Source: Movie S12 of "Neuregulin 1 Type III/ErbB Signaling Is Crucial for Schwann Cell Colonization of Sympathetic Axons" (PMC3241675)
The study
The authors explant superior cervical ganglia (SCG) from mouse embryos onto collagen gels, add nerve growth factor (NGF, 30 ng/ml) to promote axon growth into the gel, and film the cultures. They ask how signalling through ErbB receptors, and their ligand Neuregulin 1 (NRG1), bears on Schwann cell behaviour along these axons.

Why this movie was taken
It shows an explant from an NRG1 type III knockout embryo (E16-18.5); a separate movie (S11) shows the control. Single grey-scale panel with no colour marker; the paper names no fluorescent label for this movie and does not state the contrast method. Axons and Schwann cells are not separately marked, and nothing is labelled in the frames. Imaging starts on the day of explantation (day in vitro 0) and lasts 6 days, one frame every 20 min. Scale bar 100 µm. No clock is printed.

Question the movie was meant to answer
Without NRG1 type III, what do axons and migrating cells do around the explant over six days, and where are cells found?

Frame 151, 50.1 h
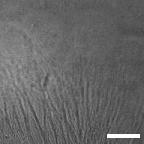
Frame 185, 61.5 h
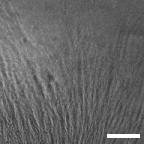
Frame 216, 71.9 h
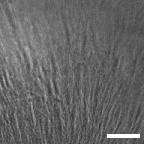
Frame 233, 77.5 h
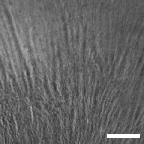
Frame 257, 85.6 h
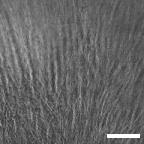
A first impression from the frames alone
The whole axon-collagen network is hauled toward the ganglion for about three days while axon tips advance. Seen: from about 47 h, bodies in the gel that had been fixed for two days move inward with the fibres at about 1-2 µm/h (locally 3-4), while growing ends still advance. The movement slows and nearly stops after about 120 h. The inner network is almost still, so stage drift cannot explain the gradient. Known: growth cones and cells pull on collagen, and axon bundles can carry tension. Inference: the adhering axon carpet, or contractile cells in the ganglion, reels in the gel. According to the earlier notes the control movie does not show this, so the pull may reflect fewer glia, changed adhesion, a softer gel or simply a different explant.

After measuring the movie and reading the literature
One growing axon fan drifts back inward
In one mutant ganglion culture, a zone of inward movement starts beside the ganglion and shifts outward behind the advancing axon tips, drawing the outer network about 60–95 µm back over three to four days; the single matched control shows no such pull, and the cause is untested.

Sympathetic ganglia on collagen send out a fan of axons. In the single NRG1 type III knockout movie this fan also drifts back toward the ganglion. The strong form occurs in 1 of 6 movies examined, and its cause cannot be tested here: there are no beads, cuts, inhibitors or second mutant.

For 36 hours the gel texture is still, within about 0.1 µm/h. Axons enter the field at about 40 hours and inward movement begins. Row speeds reach 1–1.7 µm/h, locally 3.3, and the method recovers imposed shifts. Following the flow, outer material moves 62–93 µm inward by the end while the axon front advances outward.

The first description needs correcting. The movement is at first fastest beside the ganglion, about 2 µm/h at 54 hours. The fastest zone then shifts outward, with some noise, and the inner network becomes still and finally creeps outward. This excludes stage drift, and argues against the ganglion, which is out of view after 8 hours, winding in the fan after about 72 hours. Contraction within the invading carpet of axons and cells fits best, but is inferred.

Several measurements weigh against a stronger claim. Movement clearly ahead of the tips is slight, 0.1–0.2 µm/h. Of four texture spots that predate the axons and could be followed to 70 hours or later, two moved inward by 65 and 33 µm and two at the far right did not. Some fast bodies are motile cells. Inward motion of the imaged network is therefore shown; motion of the collagen itself is only partly supported.

The matched control does not pull; its network ends 4–29 µm outward. This contrast cannot be given to genotype. A wild-type explant (S2) has a weak radial inward component, mostly confounded with drift. The ErbB-inhibited explant (S4), with bare axons, has its carpet moving outward, so bare axons alone do not produce the pull. S3 and S7 show no clear inward haul.

The paper does not report this movement; Fig. 5, its only figure of the experiment, shows endpoints. The nearest opened paper describes explants whose contraction pulls their axon network on a flat substrate, and growth cones are known to pull inward on soft gels. What remains new is a multi-day movement in collagen with an outward-shifting fastest zone, in one explant. Its practical value is a caution: cell positions and 'backward' movement in such cultures should be checked against network displacement.

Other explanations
1. Whole ganglion contracting or being dragged (about 20%). For: explant edge leaves the frame by 8 h and is then out of view, so its behaviour cannot be checked; early motion is fastest near it; published precedent (PMC5478281). Against: inner rows still or reversed after 72 h while outer rows move; almost no gel motion as the edge left.
2. Contraction by fibroblast-like cells or proximal Schwann cells (about 15%). For: motile cells visible; Fig. 5 shows proximal S100+ cells in mutants. Against: the control, in which the paper reports more Schwann cells, does not pull.
3. Gel stiffness, anchorage or depth differing between wells, as the cause of the S12–S11 contrast: very plausible, untestable with one of each.
4. Stage or focus drift, or cell-free gel shrinkage (about 5% for the main pattern). Against: gradient, sign change, shifting peak, flat first 36 h.
5. Axons sliding or shifting sideways so that oblique fibres mimic inward motion (about 5% as the whole cause, some contribution likely). For: lateral flow down to about -0.5 µm/h and lateral shifts of the tracked spots. Against: the vertical component is usually larger.

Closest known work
Nearest: PMC5478281 (opened by keyword): olfactory explants on a planar substrate; explant contraction pulls the outgrown axon network, and serum can collapse the network onto the explant. Same: inward haul of an explant's axon network. Differs: 2D, much shorter, explant-driven. Left as new: a multi-day inward movement in collagen whose fastest zone shifts outward behind the growth front, in one explant.
PMC4624864 (opened by keyword): DRG growth cones pull inward on soft polyacrylamide, net force balanced by axon tension; single growth cones, no collective displacement.
PMC7192581 (abstract opening in search only): tumour spheroids contract 3D collagen; different cells.
PMC3445819 (opened by keyword): same SCG-collagen assay; no gel displacement in the passages returned.
PMC3544780 (commentary named in the paper record): not opened.

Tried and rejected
Whole-field drift: rejected by gradient and sign change. PIV bias: rejected by synthetic shifts. Knockout-specific pull: not upheld (S2 weak inward component, S4 opposite carpet motion, n=1 per genotype). Pre-axon spots as bead substitutes: 6 found, 4 tracked to 70 h or later, only 2 moved inward. Strong pull ahead of tips: only 0.1–0.2 µm/h. Searches for axon-driven collagen hauling from ganglion explants gave no match; they cover only open titles and abstracts.

